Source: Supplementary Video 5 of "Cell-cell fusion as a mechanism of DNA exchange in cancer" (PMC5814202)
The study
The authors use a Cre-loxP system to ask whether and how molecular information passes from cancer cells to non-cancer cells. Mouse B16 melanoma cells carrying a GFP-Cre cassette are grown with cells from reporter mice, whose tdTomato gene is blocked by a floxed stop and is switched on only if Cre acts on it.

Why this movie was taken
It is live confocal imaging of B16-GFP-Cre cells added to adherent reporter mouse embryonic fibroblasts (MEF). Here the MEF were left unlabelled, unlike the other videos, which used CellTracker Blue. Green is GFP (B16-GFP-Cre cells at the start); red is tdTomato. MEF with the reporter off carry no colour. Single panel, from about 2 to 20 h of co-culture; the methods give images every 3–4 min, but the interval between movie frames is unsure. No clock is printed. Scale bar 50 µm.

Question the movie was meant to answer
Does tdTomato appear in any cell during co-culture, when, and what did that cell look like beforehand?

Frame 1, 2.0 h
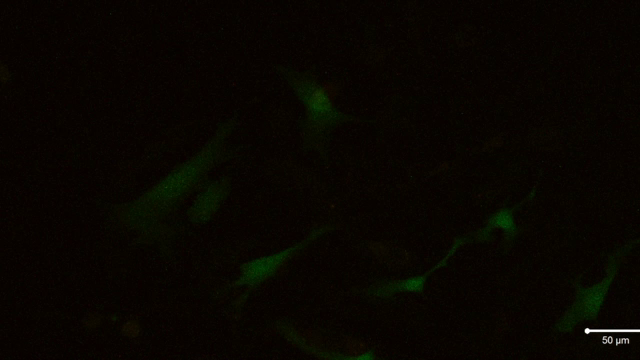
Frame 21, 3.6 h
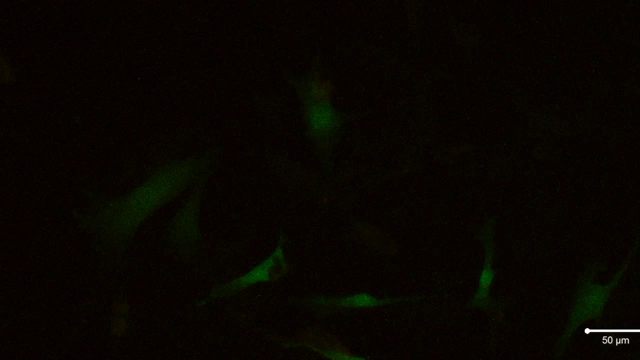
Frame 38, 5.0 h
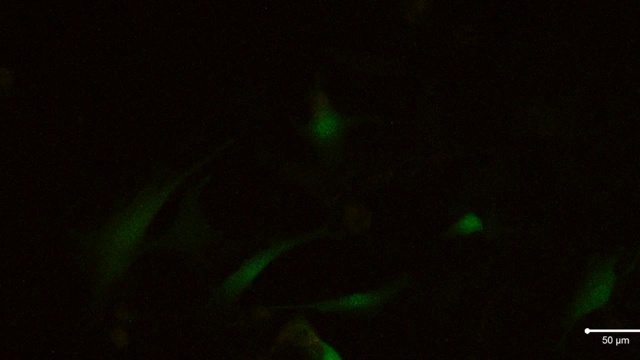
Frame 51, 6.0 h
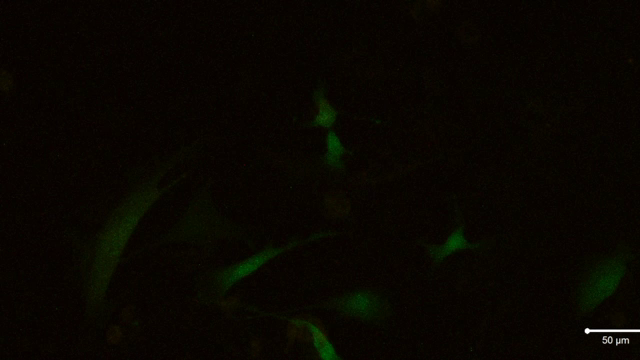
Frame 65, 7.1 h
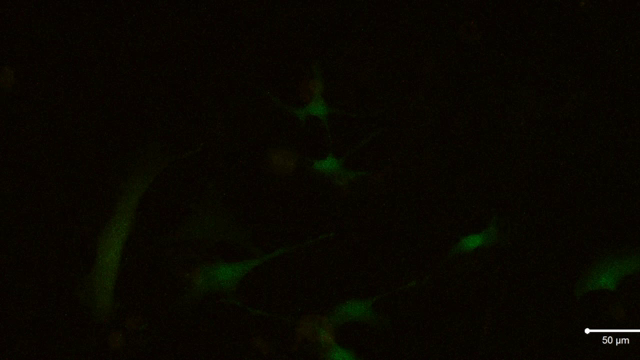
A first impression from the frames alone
The only reporter-positive cell holds diffuse GFP before any tdTomato. Seen: the cell is attached, broad and evenly GFP-positive at about half the peak of most B16 cells at 2.0 h, with no tdTomato. A trace appears at about 3 h and rises to dominate the balance after about 14 h, while bright B16 cells gain none, which excludes bleed-through. Established: tdTomato needs Cre to reach a reporter genome, then expression and maturation. Inference: visible GFP throughout the cytoplasm before the reporter fits a B16-fibroblast fusion hybrid, with B16 GFP diluted into a larger cell, better than trace Cre delivered by vesicles. Bulk GFP-Cre transfer without fusion, or an engulfed B16 cell, is not excluded because entry was not filmed.

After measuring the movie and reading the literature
The cell turning red was already dimly green
The one cell in this movie that switched on the red reporter already held dilute green protein from the cancer cells when filming began, probably because a cancer cell had fused with a fibroblast, and the source paper already reports both this cell and the fusion.

What cannot be shown comes first. In this movie the fibroblasts carry no label, the arrival of green protein was not filmed, and no nuclei or DNA were measured in the cell of interest. Fusion of this particular cell is inferred.

What is seen is clear. One cell of one in this field turns red, and it was dimly green beforehand. At 2.0 h it is broad, attached and about 0.6-0.7 as green as the B16 cells. Red separates from a dim, red-negative neighbour at about 3.4-4 h, equals green at about 14.3 h and keeps rising, while greener B16 cells gain none. Bleed-through from GFP is excluded.

Across the five movies, 5 of 5 reporter cells with a visible history were dimly green first. Three more red cells appear at the field edge with little green; their past is unknown, so the rule covers only the five. Green entry is seen in two: in Video 1 a blue fibroblast turns green within about 20-25 minutes as its melanoma neighbour dims, and in Video 2 a melanoma cell dims abruptly as a nearby blue cell gains faint green. Video 4 shows two differently coloured nuclei in one reporter cell.

Some measurements went against my first reading. I had taken rising total green as a sign that the cell makes GFP from a melanoma nucleus. If the late green includes the largest red spill the data allow, green falls instead, so I withdraw that point. Two adjoining nuclear outlines at frames 158-175 are suggestive only. A dim green neighbour never turns red, so dilute GFP alone does not predict the reporter. Onset here also seems fast compared with Video 1.

Fusion remains the best reading, about 85%, because labelled sister movies show it and because the paper finds neither vesicles nor transwell culture above control, no tdTomato in either parent alone, and Cre DNA in 20 of 20 clones. Ploidy is mixed: 12 of 20 clones exceed B16, 7 do not differ, 1 is lower.

The finding is not new. The paper says that in Video 5 a tdTomato-positive cell originated from a GFP-positive cell, and draws the same inference for Video 3; Figure 3 shows the sequence and the GFP in reporter cells. Melanoma-fibroblast fusion was reported earlier with dyes and chromosome probes, prostate cancer-stromal fusion by binucleate hybrids. Left over are a time course and one unidentified green neighbour that stays off, which this movie cannot resolve.

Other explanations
1. Bulk GFP-Cre transfer or transient cytoplasmic continuity without a lasting B16 nucleus, about 10%. For: D holds dim GFP that fades; at high assumed spill H's own green also falls late. Against: only the paper's clones (20 of 20 with Cre DNA) and the filmed joining in Video 1, neither of them from H.
2. Engulfed B16 cell, about 3%. Against: no compact bright body inside H from frame 1 on.
3. Trace Cre from vesicles, about 1%. Against: visible bulk GFP first; vesicles and transwell not above control.
4. Leaky reporter MEF or bleed-through, about 1%. Against: MEF alone show 0% tdTomato and B16 alone 0% in Fig 1B; B16 cells here show no red.

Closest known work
PMC5814202 (source; opened in part, plus Figures 1-4): same cell and same claim; differs only in having labelled MEF and genomic tests in other experiments. What is left as new: measured time course and the unmarked red-negative neighbour.
PMC4926360 (opened at passages): melanoma cells fuse spontaneously with human dermal fibroblasts in 24 h, shown by two dyes and sex-chromosome FISH, 0.17-0.31%; no Cre reporter, and the filmed fusion was with a monocyte.
PMC3411834 (opened at passages): prostate cancer-stromal fusion with two-coloured nuclei; no real-time recording, weeks rather than hours.
PMC5308617, PMC10931070, PMC5795285 (search abstracts only).

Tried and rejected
1. 'H goes on making GFP': withdrawn after the spill bound; true spill was not measured.
2. Dating onset from the B16 red-green fit alone: z = 3 at frame 1, but D carries the same offset.
3. Integrated GFP at frame 51 in a check: mask took the whole image; discarded.
4. Integrated GFP of D: not measured, since it overlaps H and a B16 cell; centre values 22 (frame 8), about 16 (21-25), 3-10 later are affected by overlap and flattening.
5. GFP-poor edge red cells as counter-examples: not accepted or dismissed; history unseen.
6. Boxed red maximum for Video 1's hybrid before frame 206, and for Video 2 before about frame 112, was not reliably on the cell; only later values used.
7. Comparing onset lags between movies quantitatively: display settings differ.

